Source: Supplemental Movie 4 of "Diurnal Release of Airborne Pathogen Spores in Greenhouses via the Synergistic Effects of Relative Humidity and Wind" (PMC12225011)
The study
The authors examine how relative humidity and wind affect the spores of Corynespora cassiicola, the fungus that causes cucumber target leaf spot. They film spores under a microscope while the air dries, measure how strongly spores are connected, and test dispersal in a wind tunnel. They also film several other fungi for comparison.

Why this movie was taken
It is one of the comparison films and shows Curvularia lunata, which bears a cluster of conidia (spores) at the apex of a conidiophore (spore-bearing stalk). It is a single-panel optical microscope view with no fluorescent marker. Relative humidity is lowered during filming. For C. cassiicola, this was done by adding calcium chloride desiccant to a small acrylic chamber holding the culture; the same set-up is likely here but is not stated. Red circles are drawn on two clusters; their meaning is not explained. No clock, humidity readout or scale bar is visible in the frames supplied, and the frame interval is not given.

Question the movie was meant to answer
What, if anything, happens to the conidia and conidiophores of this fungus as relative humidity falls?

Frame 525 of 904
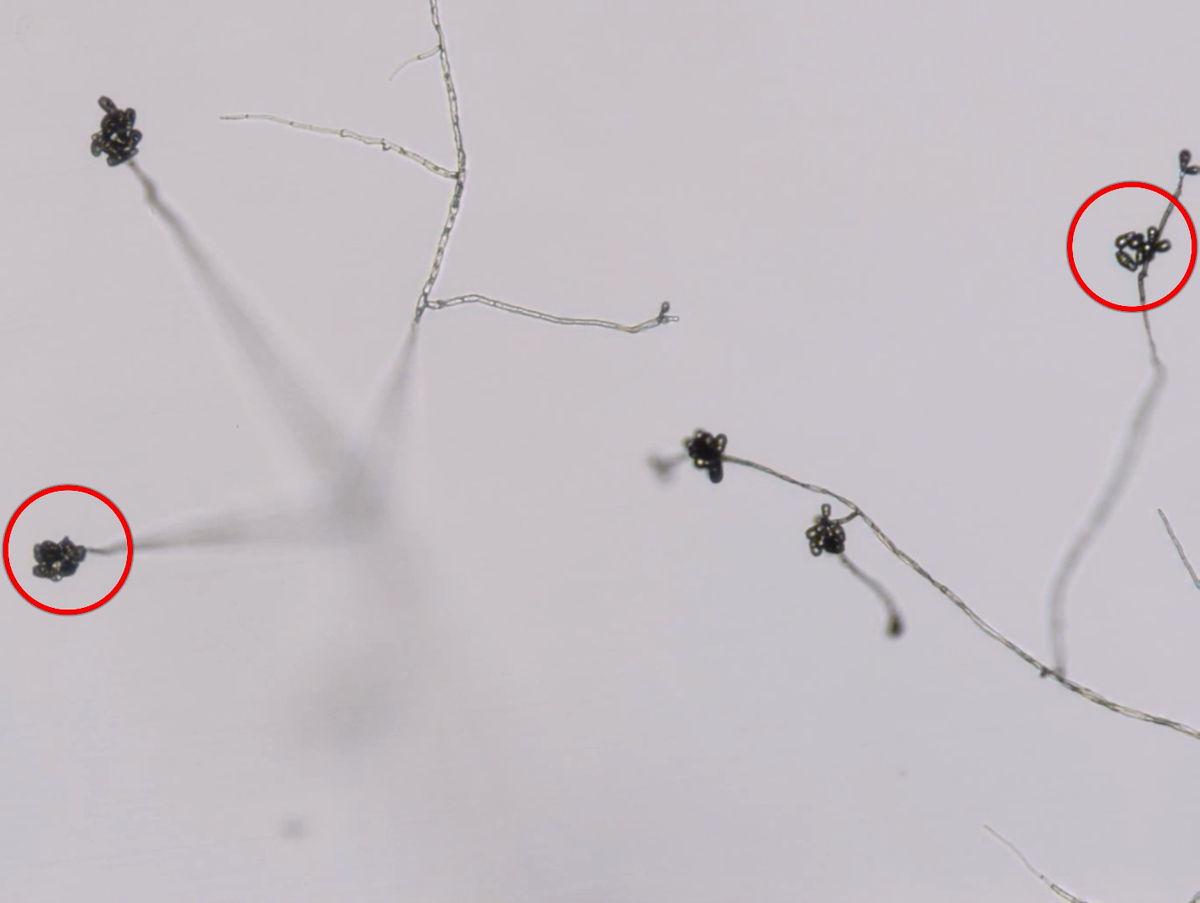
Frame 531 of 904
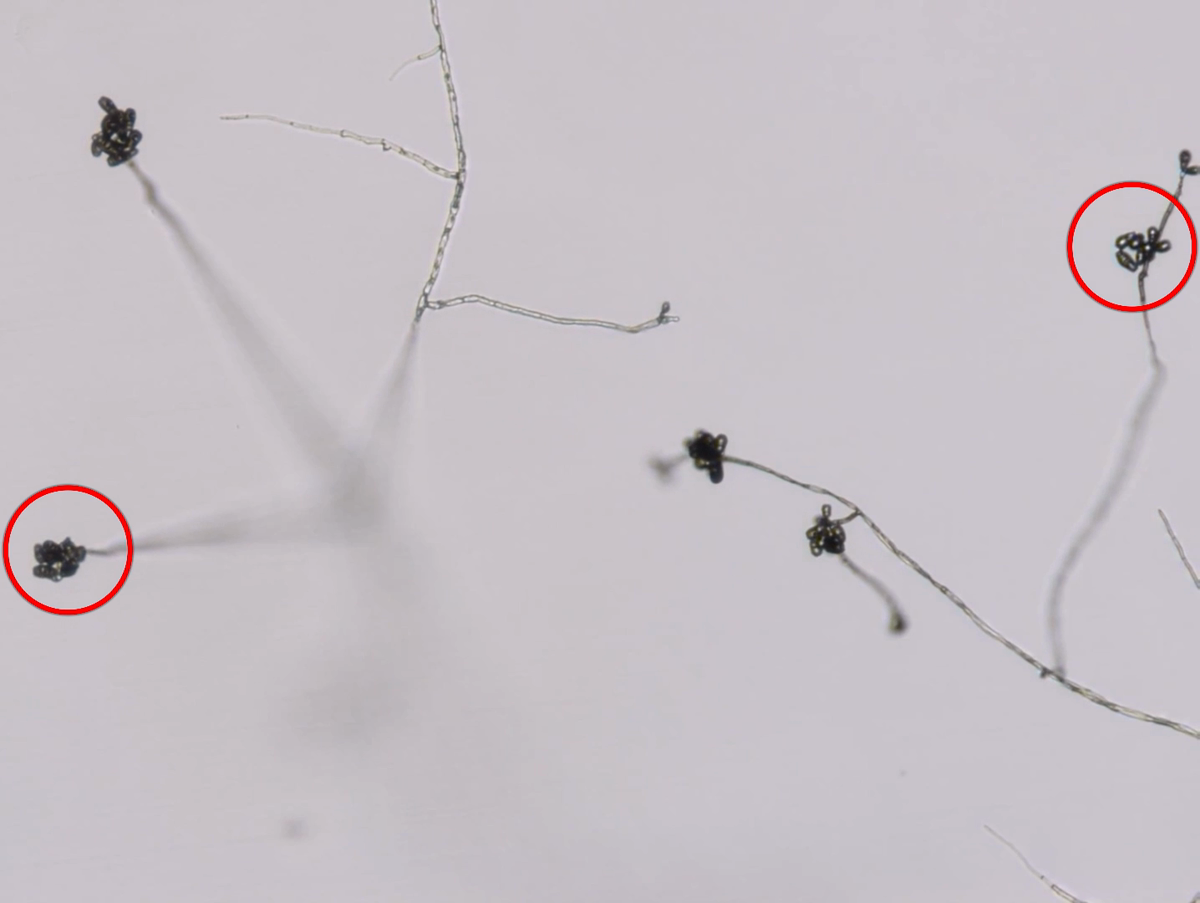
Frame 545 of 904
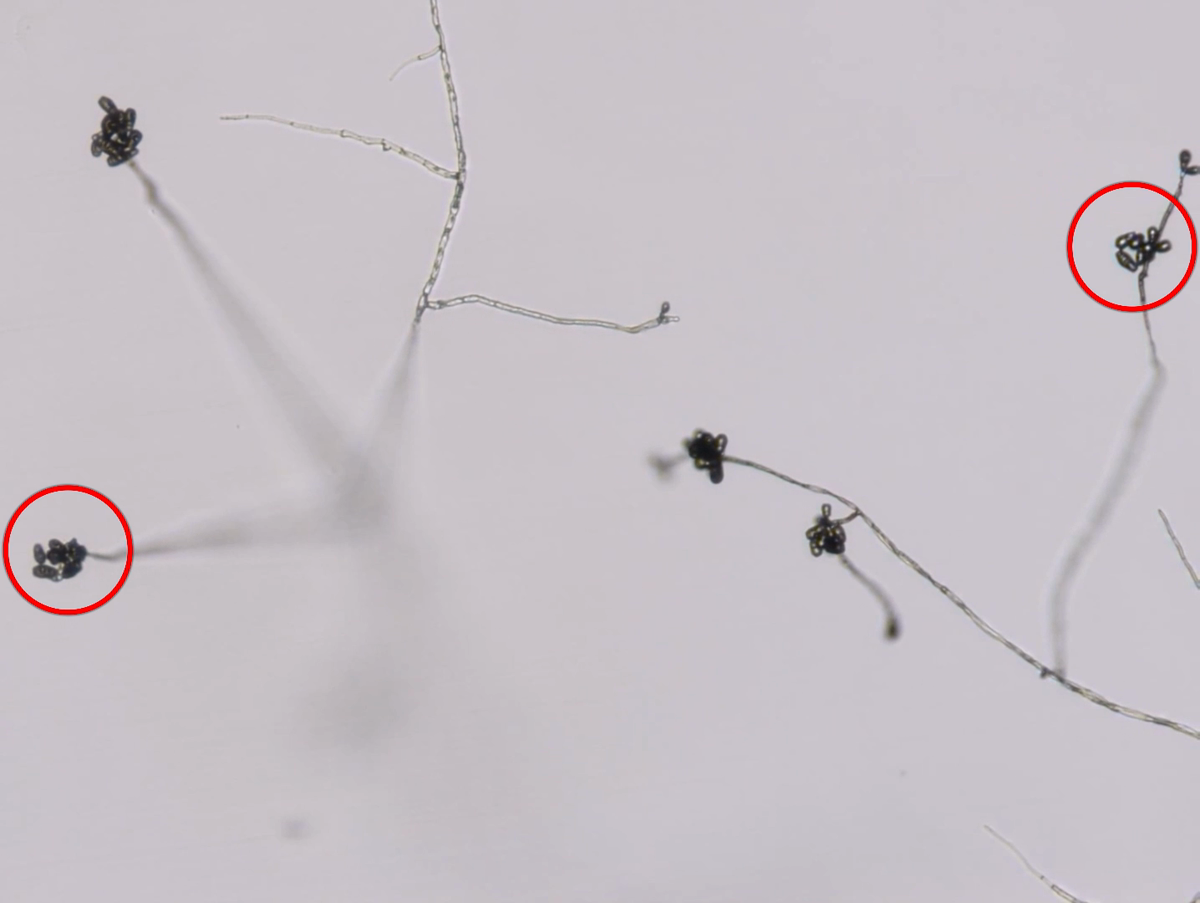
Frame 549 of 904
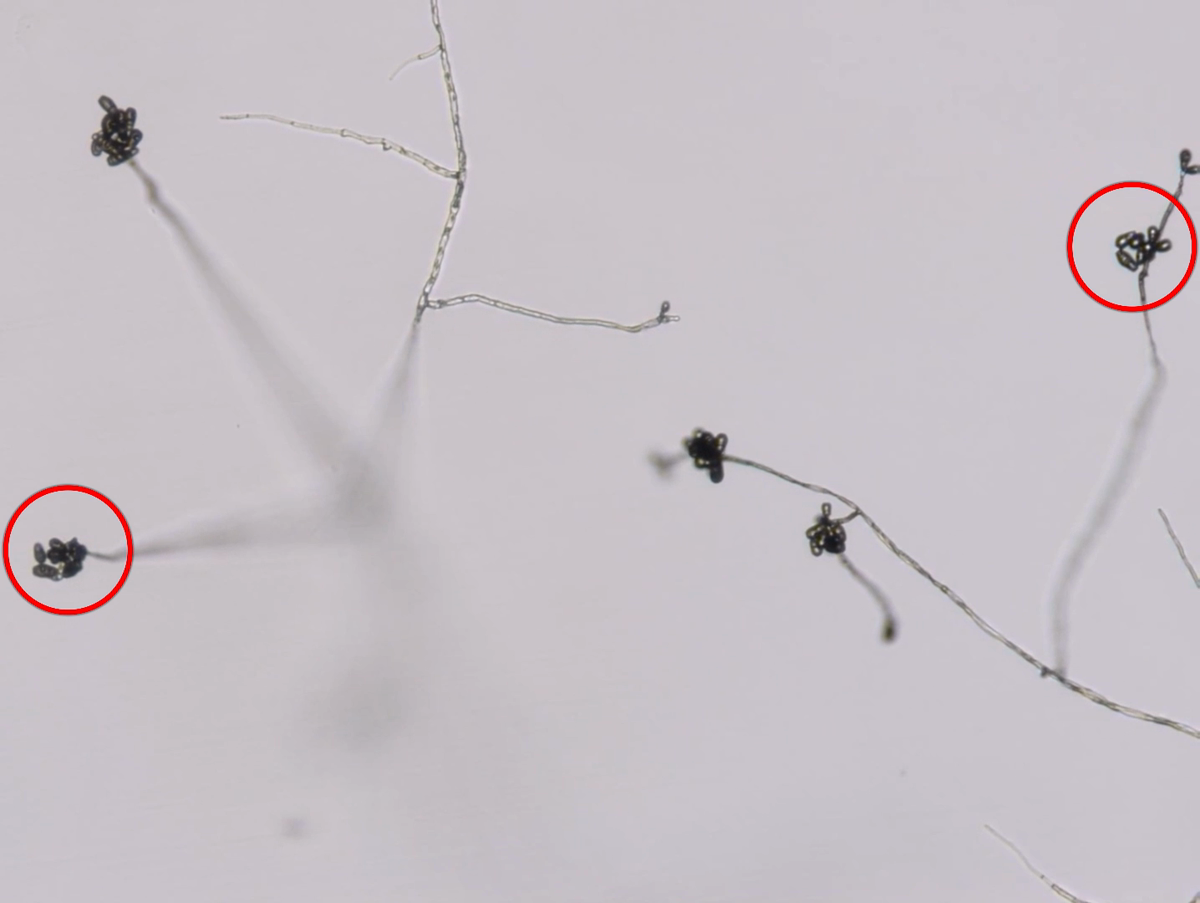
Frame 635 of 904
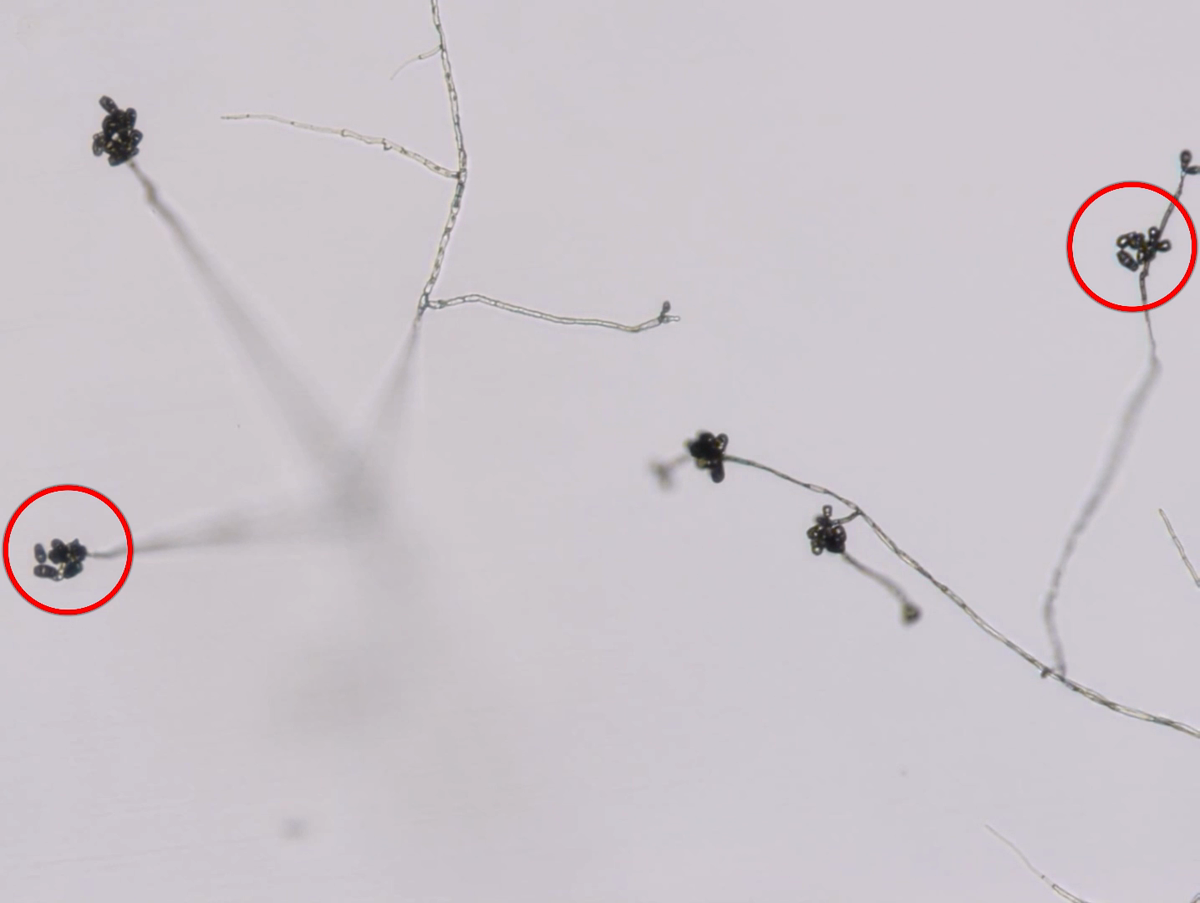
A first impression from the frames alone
Stalks and conidia reverse together, then dry past their earlier state. Seen: the terminal group swings away from the main hypha, the right stalk partly straightens and conidia regain gloss. All then reverse and go further. Inference: a shared cause, most likely a brief rise in humidity, drives separate structures, so the stalk acts as a reversible hygroscopic actuator rather than simply collapsing. This gives an unplanned dry-wet-dry cycle inside one film.

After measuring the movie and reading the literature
Drying fungus briefly re-swells and its stalks unbend
In one film of a drying mould, two bent stalks and three shrunken spore heads partly recovered at the same time and then dried further, probably because damp air briefly returned, although humidity was not shown.

The tests that would prove the cause cannot be run: this film has no humidity or temperature trace, there is no constant-humidity control among the films opened, and there is one event only.

What is seen is clear. As this Curvularia culture dries, stalks bend and conidia shrink and darken, mostly in a burst after frame 467. From about 531 this runs backwards. The end of the stalk beyond the lower central head swings away from the main hypha, the right stalk partly straightens, and conidia fill out again. After about 565-575 everything reverses once more and ends drier than before. This holds for 2 of 2 tracked stalks (39-55% of the drying change recovered) and 3 of 3 heads that could be segmented (33-65% by outline). Template tracking shows the same return in the upper-left stalk patch and the lower central head, while fixed patches move half a pixel or less.

Some measurements go the other way. The right head hardly regains brightness; most of the upper-left head's area gain falls across a whole-field jolt; part of the left head's brightening is a conidium moving apart. The main hypha does not recover visibly. The high correlations (0.83-0.99) are between smooth curves and should not be read as independent proof.

The likely cause is a brief partial rehydration. The reversal starts at the end of a jolt at 525-531, and the protocol for the main fungus has the chamber opened by hand. But only one of five jolts precedes a reversal, the second drying begins without one, and the background pauses in its brightening without falling back. Handling is therefore only somewhat more likely than not, and a temperature change remains possible. Focus, replay and gas bubbles fit poorly. Calling the stalk a hygroscopic actuator goes beyond the evidence: wall movement and refilling of living cells were not separated.

There is no clear repeat in five other films; two show small ambiguous backward steps.

The source paper's passages that I read, its Figure 2 and the supplement text returned do not report the reversal. The paper calls the Curvularia conidiophore stationary, which the two tracked stalks contradict. Other papers were seen only as abstract openings; moss spore capsules show the general principle. What is left is a single, partly reversible dry-wet-dry episode in C. lunata: a new case of a known kind, with a probably mundane trigger.

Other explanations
1. Focus or stage shift. For: jolts; much of the upper-left area gain spans a jolt. Against: stalk recovery is gradual between jolts, hypha sharpness is flat, fixed patches move <=0.5 px. 4% for the whole event, higher for the upper-left area step alone.
2. Temperature drift changing local humidity. Would look the same; no log; not excluded. 15% as the ultimate trigger.
3. Gas bubbles releasing wall tension. For: bubbles are reported in dried C. cassiicola. Against: should be abrupt, cell by cell and not undone; here gradual, shared and reversed. 5% for the whole event; possible for single conidia.
4. Replayed or edited footage. Against: the conidium that moves apart at 531-541 stays apart; no repeat in the recurrence map. 2%.
5. Mechanical relaxation after the jolt. Could move one stalk; does not explain conidia refilling in separate heads. 5%.

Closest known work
The nearest paper opened is the source, PMC12225011 (passages; Figure 2). Same: shrinking, twisting and movement of spores as humidity falls. Different: drying only, and it calls the C. lunata conidiophore stationary. Left as new relative to it: stalks bend, and bend and spore shrinkage partly reverse in one event.
Not opened, abstract openings only: PMC5777488, PMC6303758 and PMC10656297 (moss peristomes move with humidity; same general principle, different organism and tissue); PMC5727360 (water sorption by Penicillium conidia).
From memory, leads only: hygroscopic twisting of Botrytis and Peronospora spore stalks, drying-driven release in Curvularia relatives. Five searches (33-36, 38) found no reversible C. lunata stalk bending in the open collection, which covers little of the older literature.

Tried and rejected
First tip tracker used a wrong window; replaced in a check. Outline and brightness of the two central heads failed (too dark). hyphaA and hyphaB registration was unstable and not used as evidence. Two left-head crops missed the head; redone in a check. First recurrence run returned nothing; redone in a check. Focus and replay rejected as the main cause. Movie 5 frames 179-181 (pale hyphae turn plump and back) and the Movie 2 back-bend not counted as repeats. My earlier statement that other heads were steady was too broad: the lower central head and upper-left stalk patch also move back 3-4 px.

